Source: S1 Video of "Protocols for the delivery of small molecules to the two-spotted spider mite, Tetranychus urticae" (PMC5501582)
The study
The authors work out protocols for preparing age-matched populations of the two-spotted spider mite, a plant-feeding mite, and for delivering small molecules to them by artificial diet, leaf coating or soaking.

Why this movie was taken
It belongs to the egg-handling part of the protocols. In that protocol, adult females (London reference strain) lay eggs for 1 day on the bottom of a polystyrene cup and are removed; the eggs are then covered with water. Here eggs had been under water for 4 days at 26°C, the water was removed, and they were filmed at 26°C and 50% relative humidity. Single view against a dark background; no stain, marker or genetic modification is mentioned. The recording covers 1.5 h after water removal, played 120 times faster than real time (distinct images are roughly 15 s apart, estimated from the file). No scale bar or clock is visible in the first and last frames, and the magnification is not stated.

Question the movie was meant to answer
What happens to the eggs during the first 90 minutes after the water is removed, and how is the timing distributed among them?

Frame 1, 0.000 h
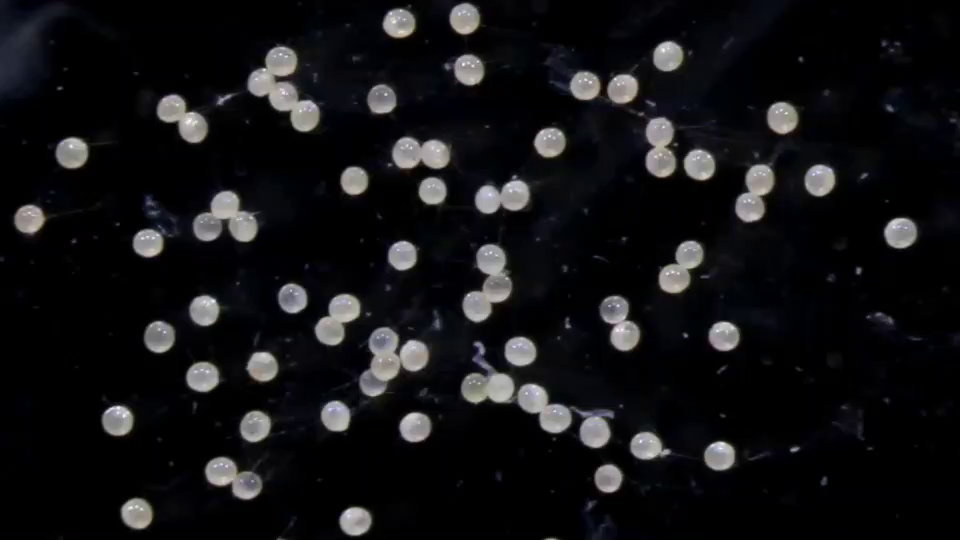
These are spider mite embryos, each enclosed in a spherical chorion and fixed where its mother laid it; the fine strands beside some eggs are probably her silk. From other work, the embryo turns yolk into a six-legged larva within a few days at this temperature. It takes in air through two perforating organs in the shell, and the finished larva rotates inside the egg, probably cutting the chorion with its appendages, before it walks out (PMC7645644).

Because the females laid for a full day, these embryos began development up to about 24 h apart. Four days under water should have allowed most to approach or complete embryogenesis. In related work, eggs laid over 24 h were kept at 100% humidity for 4 days to line embryos up just before hatching, and eggs of this species die if oxygen is absent for more than about 8 h (PMC7645644). Submersion might therefore block hatching mainly by keeping the shell wet, or by limiting oxygen without removing it, so that older embryos wait while younger ones catch up. Removing the water tests this: a shared block should give clustered hatching, whereas age differences alone should spread it out.

At the start, all 71 eggs in full view appear whole, round and turgid, with no free larvae or clearly empty shells. Most are pale and opaque, while about ten are greyer and more translucent, possibly reflecting differences in stage, yolk or viability. Limbs and eyespots are not resolved, so readiness to hatch cannot yet be judged.

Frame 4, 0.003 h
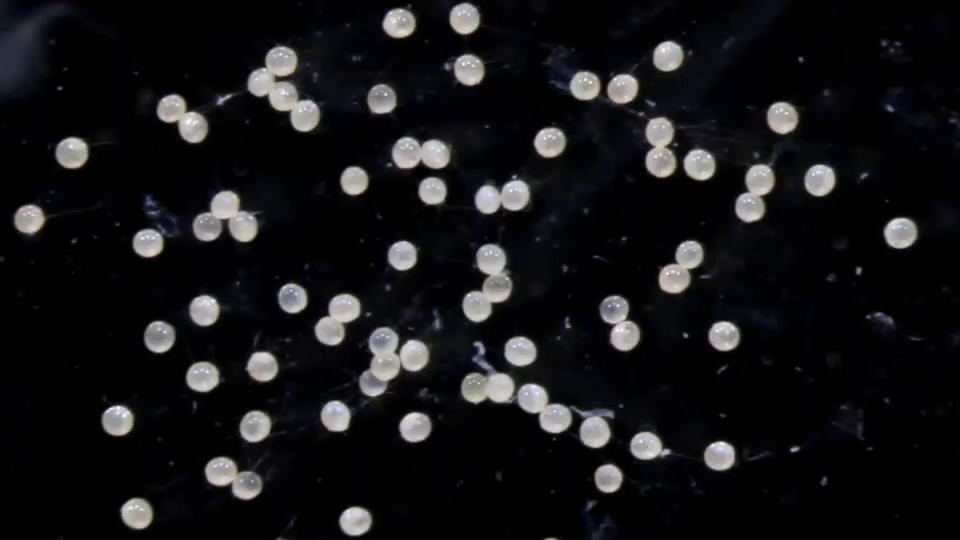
The embryos stay enclosed over these first ten seconds or so: every chorion remains round and taut, no egg has split, dimpled or shifted against its neighbours, and no larva is out. All eggs look about a tenth brighter together, which is an imaging change, and the greyer, more translucent ones remain the greyest. The first seconds of air therefore neither create nor remove that difference.

Exposure to air does not make the shells burst at once, as a purely mechanical release of already straining larvae might. If water was holding back hatching, the embryos probably still need time for oxygen to rise, the shell surface to dry, or the larva to begin moving against its shell. The interval is too short to tell these apart, or to say whether hatching will be clustered or spread out.

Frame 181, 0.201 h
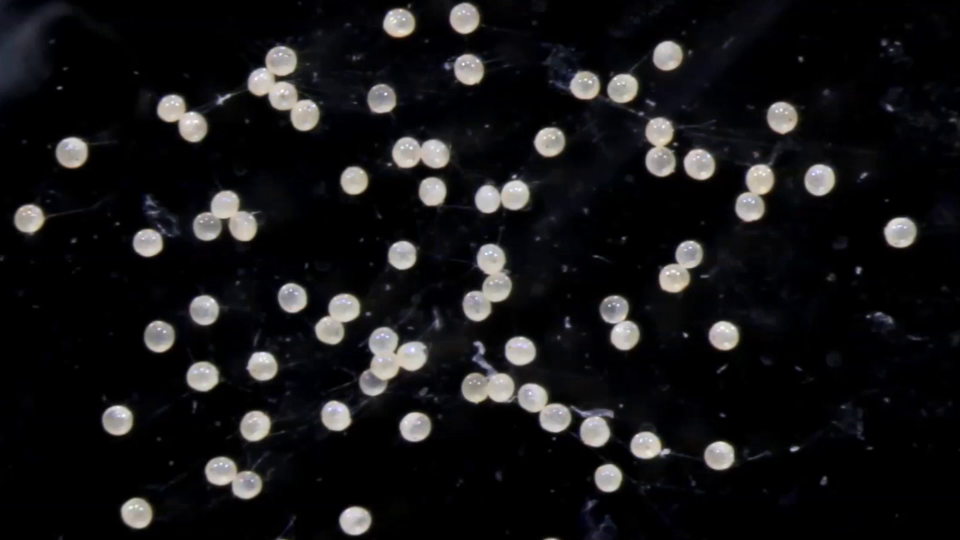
The first larvae now appear to be working inside their shells, and one shell is yielding. In the central cluster, one egg stays round until about 0.10 h, then by about 0.13 h becomes oval and presses against its neighbour; it is still elongated at 0.20 h. A taut chorion would not lengthen like this by itself, so the larva inside is probably pushing and the shell has probably begun to split. Simple drying should dimple the egg instead.

Elsewhere, dark marks that are probably pigmented eyes or dense parts of the body move within eggs that remain rounded. In an isolated egg on the right, a small pigmented spot climbs the flank from about 0.15 h, and a dark patch shifts across an egg of the upper-left chain from about 0.08 h. Such drift fits the rotation by which this species is thought to cut its chorion before hatching (PMC7645644). Another egg, in the upper centre, briefly pushes out a small point at about 0.16 h and then rounds up again.

No legs or free larva can be seen yet. This lag of at least several minutes fits a hatching step that needs time in air, but so few eggs cannot distinguish release from a block from ordinary age differences.

A few greyer eggs, including one in the chain of three above, become paler while other greyer ones do not change. Their embryos may be turning, or the shell drying or filling with air.

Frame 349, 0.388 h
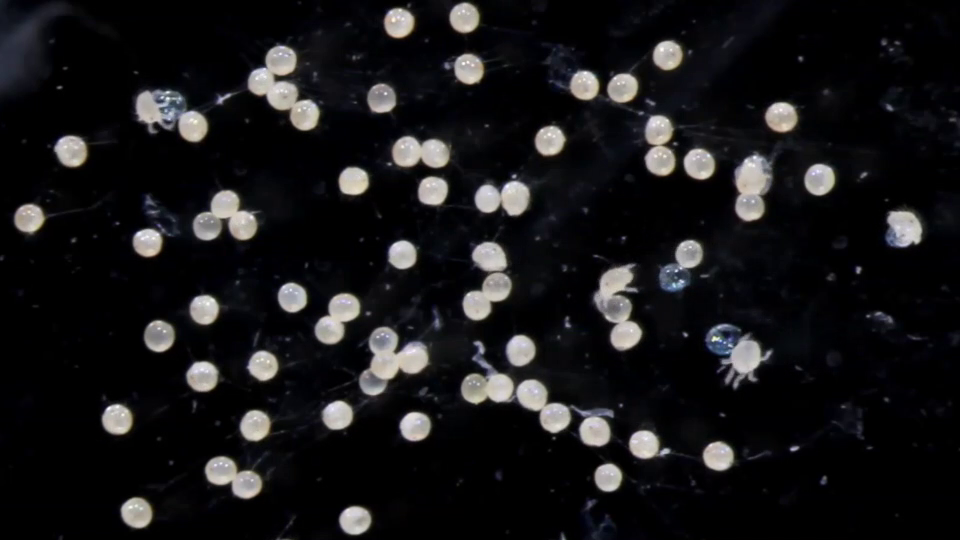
The first larvae are now leaving their shells, about 20 minutes after the water was removed. The isolated embryo on the right turns first: its eyespot-like mark crosses the egg between about 0.20 and 0.27 h while the chorion is drawn out of round. The shell gapes by about 0.33 h and legs are out by about 0.35 h. Its neighbour does the same, its mark sliding from near the top to the bottom of the egg before the shell opens at about 0.34 h. Several minutes of turning, probably cutting the chorion, thus end in an exit of a minute or two. The neighbour's larva climbs onto a nearby pair of eggs, so its legs already work. The larvae leave behind clear, glinting chorions, probably thin shells now filled with air. Three more eggs are open or opening.

The first oval egg, in the central cluster, shows a limb-like projection at about 0.26 h and a glinting gap in its shell by about 0.36 h, yet its larva is still held there while the others have walked away. Opening first does not mean leaving first.

Several other eggs are bulging, probably from larvae pushing. A handful of openings close together after a quiet lag favour release of waiting embryos, but about 65 remain enclosed, so an age spread is still possible.

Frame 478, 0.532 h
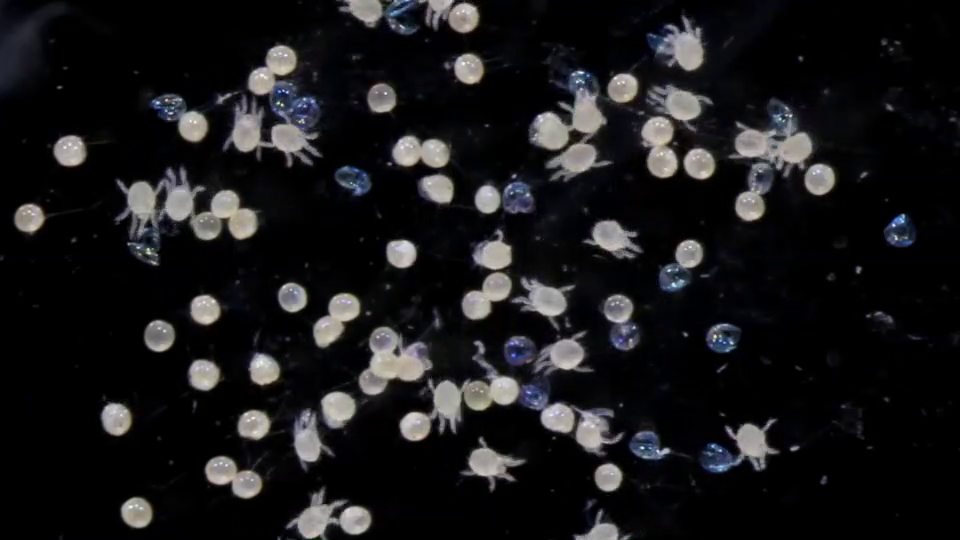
Hatching has now become a wave: about 20 of roughly 70 eggs are empty, against two or three at 0.388 h with a few more open, so some 17 embryos left their shells in under nine minutes. That acceleration strengthens the case that water held back larvae that were ready to hatch.

The final exit is fast. In the chain right of centre, one embryo goes from a closed egg to a half-out larva in about 80 seconds, and it has walked clear by the next 90. Turning and cutting inside the shell probably take longer than exit itself. Larvae walk over unhatched eggs, but the isolated egg left of the upper centre bulged with none near it, so contact is not required.

The release is not simultaneous. Most greyer eggs remain closed beside hatched neighbours, and the lower-left eggs are nearly all intact. Those embryos may be younger, perhaps from later laying, or their patch may have dried later; some may be inviable.

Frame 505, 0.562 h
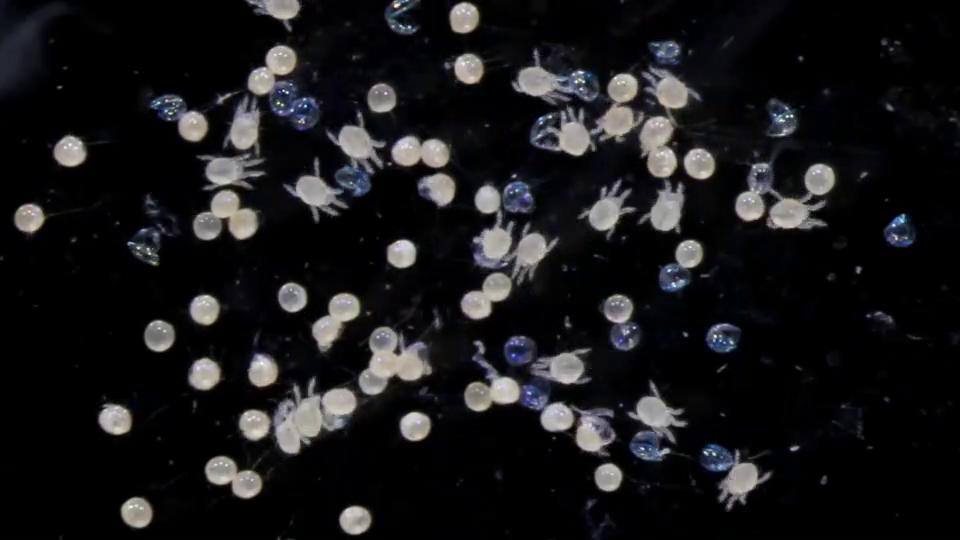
Hatching continues, but few embryos get fully free in under two minutes: about one completes its exit while several more are partway out. In the upper cluster right of centre, one larva stays in its gaping chorion for nearly a minute, then gets its body and legs out within about 20 seconds, leaving a clear, empty shell. That probably reflects a slow freeing of the legs, then quick exit once they can grip. The larva near the centre is slower: its legs are already showing at the start, yet it still rests against its shell at the end, so exit time varies between individuals.

The oldest opening, in the central cluster, still has its larva beside the gaping shell, so slow exits are not confined to late starters. Hatched larvae wander and pause among the eggs without any common direction.

Nearly two-thirds of the eggs are still closed, including most at the lower left, though one there has now opened beside two larvae. The release remains spread over minutes, as expected if embryos differ in readiness or local drying.

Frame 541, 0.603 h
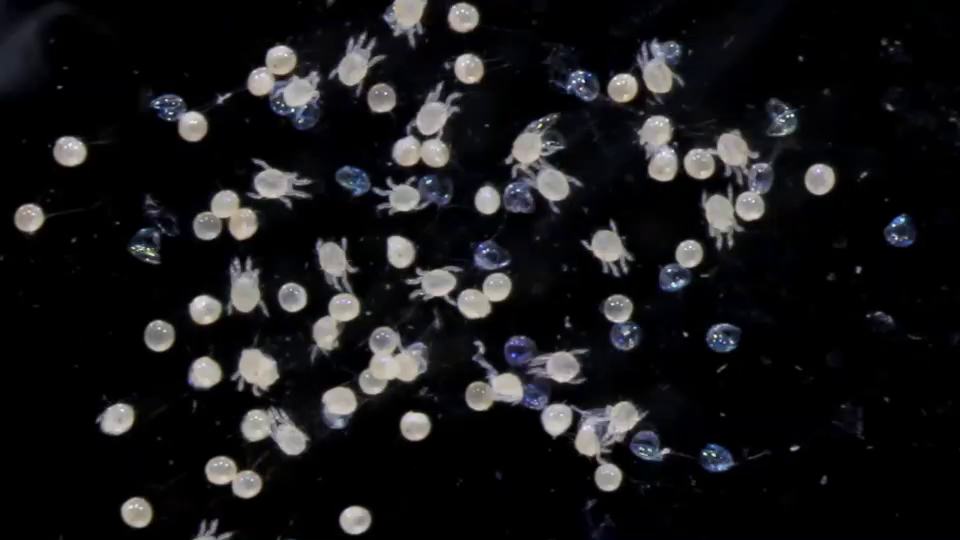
Hatching continues, but this interval adds only about two completed exits, while more larvae seem to be working at their shells. In the upper centre, an embryo that had begun opening its chorion gets free within the last minute or so, leaving its larva beside a clear shell. The slow central larva finally walks off its chorion by 0.583 h and crosses a nearby pair of eggs.

Others show that emergence can stall midway. In the upper cluster right of centre, one embryo keeps what look like legs projecting for all two and a half minutes without leaving, so my suggestion that exit is quick once the legs are free was too simple. Body drag, shell adhesion or incomplete inflation could be limiting.

Several previously rounder eggs near the centre and lower left now bulge or show a glinting edge, probably the next larvae pushing. About 22 shells are empty. Many embryos remain enclosed, including most greyer ones, so the spread in readiness persists.

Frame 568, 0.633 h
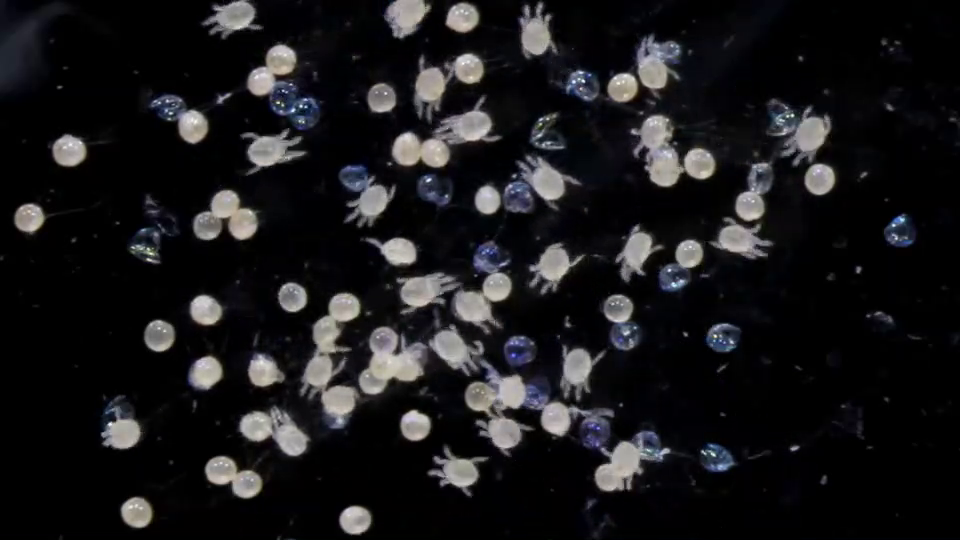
Hatching continues at a modest pace, and several embryos are now partway out of their shells. At the far lower left, one splits its chorion from about 0.613 h and by the end has its body and legs out beside a clear shell. In the pair below centre, a bulging embryo shows a small protrusion by 0.618 h and has several legs out by 0.633 h. The lone embryo near the centre pushes a leg-like projection through its shell at about 0.613 h, yet its body is still inside more than a minute later. In these eggs the limbs seem to breach the shell before the body follows, probably driven by body-fluid pressure and muscle.

The larva beside the upper-central shell stays put while a freshly walking one climbs over it, so being out does not mean immediate dispersal; it may be resting, hardening or still partly attached.

The lone egg below centre now has a small peak, possibly the next to open. Most greyer eggs remain round, which keeps slower development or inviability open.

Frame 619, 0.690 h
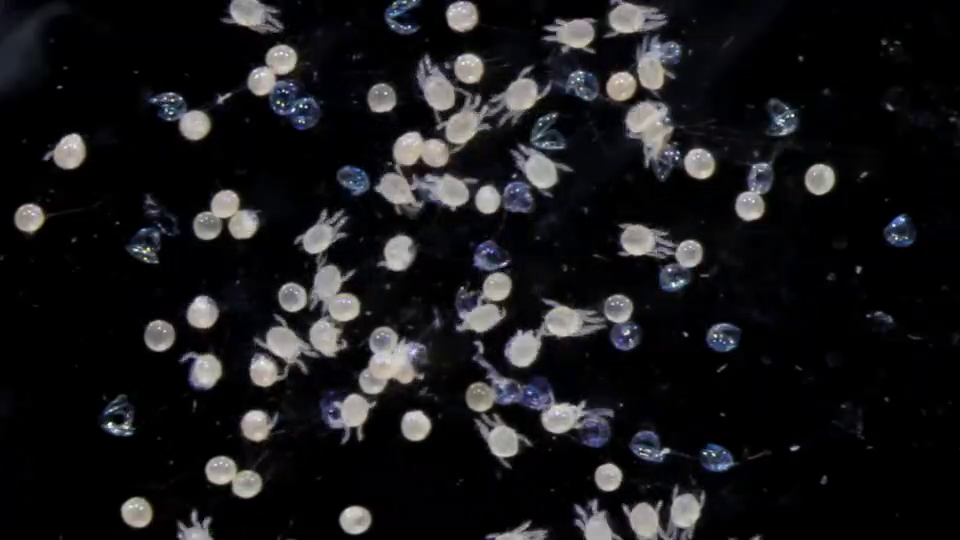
Hatching quickens a little and spreads to embryos on the left side of the group, which had lagged: about five leave their shells in some three and a half minutes, bringing empty shells to about 28. In the pair of touching eggs near the centre, one larva with its legs out pulls free by about 0.66 h, and the chain right of centre and the upper cluster right of centre each lose one between about 0.635 and 0.65 h. The far-lower-left larva walks off by 0.643 h, leaving an empty shell, and another left of centre steps clear by about 0.690 h.

At the far upper left, one embryo pushes a leg-like projection out of its previously closed chorion. Another left of centre does the same, and one of the nearby group of three shows small projections. This supports limbs leading the body through the split.

The lone central embryo is still held in its chorion more than four minutes after its limb first appeared, so freeing the body can be the slow step, perhaps limited by force or shell adhesion.

The lone egg below centre has not opened, so its peak was a poor predictor of imminent hatching. Some 40 embryos remain at least partly enclosed, including most greyer ones, so the release is clustered but far from synchronous.

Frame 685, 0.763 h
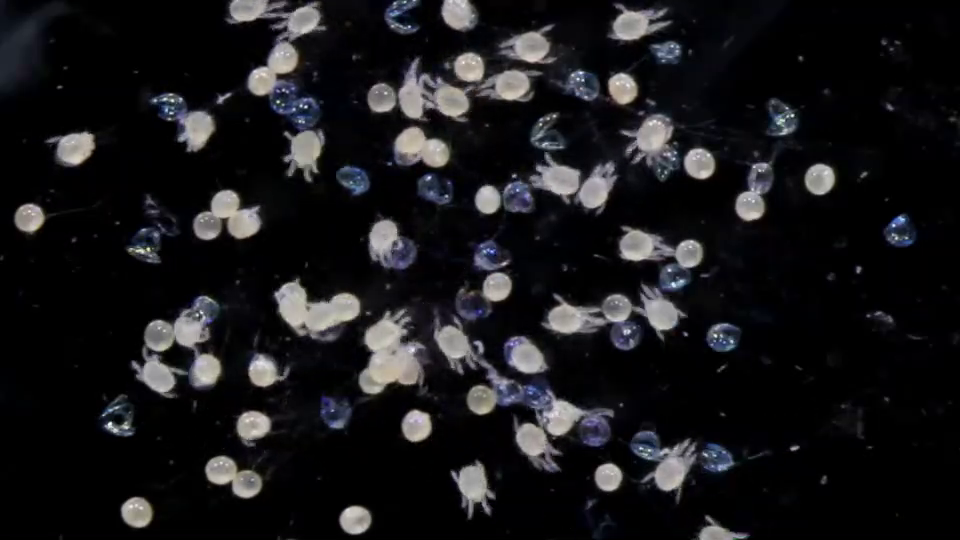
Hatching continues at the left and centre but more slowly than in the main wave, with about three embryos completing or nearly completing exit in just over four minutes. The long-stalled central embryo finally slides out at 0.751 to 0.763 h, leaving a clear chorion beside it about nine minutes after its limb first broke through. Its stall was therefore a delay, not a failure, probably ending when the body came free of the shell.

Others are quicker: in the upper-left chain, an embryo closed at 0.690 h has its legs out by about 0.739 h. Further down the left side, another leaves an empty shell by the end. One of the upper-central pair now bulges from a gaping chorion, while the far-upper-left embryo remains only partly out.

Larvae roam over eggs and old shells, and some leave the field, so empty shells track hatching better than larvae do. Most lower-left eggs, several right-hand eggs and the greyest one below centre remain round, consistent with later readiness or inviability.

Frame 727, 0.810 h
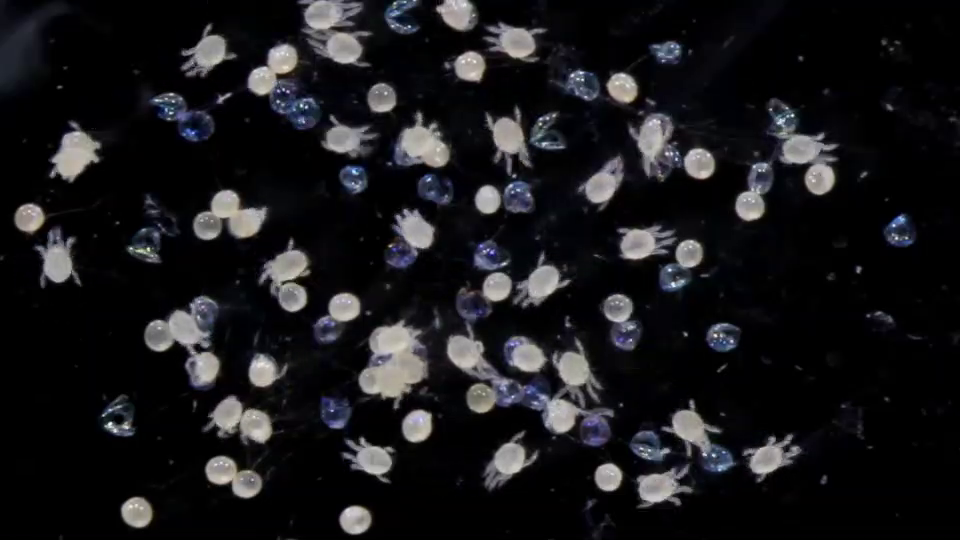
Few embryos complete hatching in these three minutes; most progress is in eggs already opening. In the upper-left chain, the embryo whose legs were out earlier pulls free of its chorion at about 0.78 to 0.79 h, leaves a clear shell and walks away. One of the upper-central pair, bulging from a gaping shell, holds still until about 0.80 h, then shifts onto its neighbour with what look like legs showing by 0.810 h. This again fits a long hold followed by rapid release, probably when the body slips past the shell rim.

At the lower left, an embryo now bulges from a wider gap, and a previously round upper-central egg has a small point, though such peaks have predicted opening poorly. The far-upper-left embryo remains stuck while another larva reaches it.

Where larvae leave the row left of centre, they expose two intact eggs and an empty shell. Roughly 25 to 30 eggs still look closed, including the greyest, so the initial burst now has a slower tail, consistent with differing readiness.

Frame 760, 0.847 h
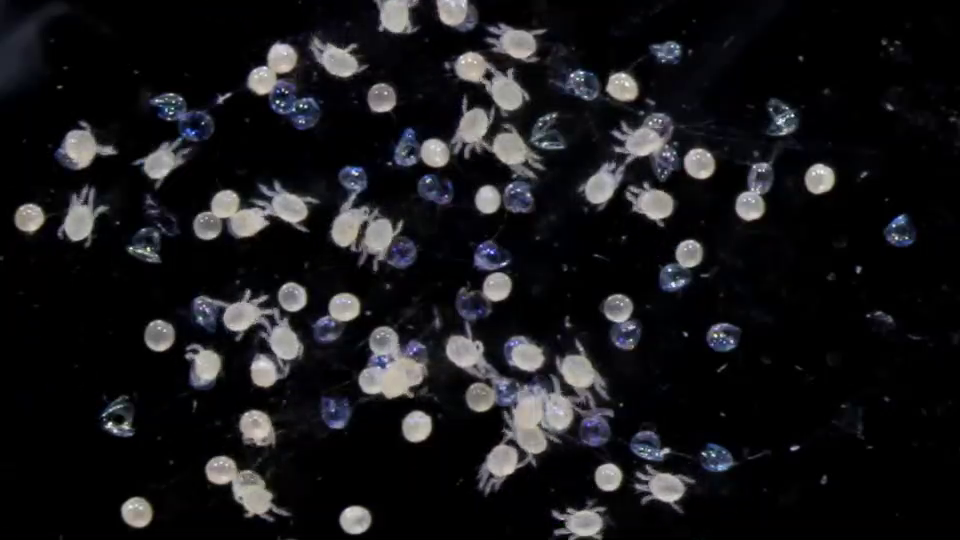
Hatching stays in its slow tail, with one exit completed and another nearly so in just over two minutes. The held embryo of the upper-central pair finally walks off at about 0.82 h, leaving a clear chorion beside its still-closed neighbour. The far-upper-left embryo, only partly out since about 0.69 h, has its body largely clear of its shell by 0.847 h, so this long stall also looks like a delay rather than a failure.

Other embryos remain held. One in the group of three left of centre has shown projections for over nine minutes, and two at the lower left wave or extend legs while their bodies stay in place. Working legs are therefore not enough; shell grip or adhesion probably limits release.

Larvae climb over the lower-left pair without either egg opening, so contact does not promptly trigger hatching. Roughly 25 eggs still look closed, including a translucent one uncovered in the central cluster, consistent with later readiness or inviability.

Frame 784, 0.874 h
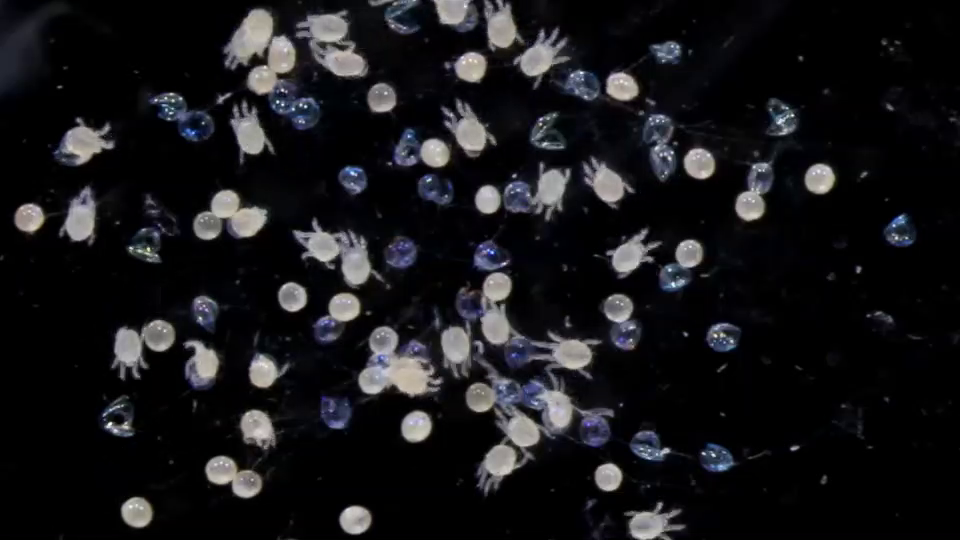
Few embryos get free in these roughly 100 seconds, so hatching stays in its slow tail. In the upper cluster right of centre, the embryo whose legs had projected since the main wave finally slides off its shell and is gone by about 0.857 h, leaving a clear chorion after a hold of well over fifteen minutes. Near the centre, a larva moves away by about 0.874 h from a shell that was already empty; it had come there to rest, so a still larva beside a shell is not always one that is being held.

At the lower left, one embryo's legs become clearer while its body stays in place, and another with a waving leg has lifted further from its shell. Both probably still have the body gripped by the chorion. The far-upper-left larva remains beside its shell despite working legs, and the embryo in the group of three still has not come out. Adhesion or a pause for hardening could explain these delays.

A larva crosses a greyer egg left of centre, and another leaves the lower-left pair, yet these eggs remain round, again arguing against contact as a prompt trigger. With the larvae moved, I count nearer 28 closed eggs, so my previous 25 was slightly low. They may be less mature or inviable.

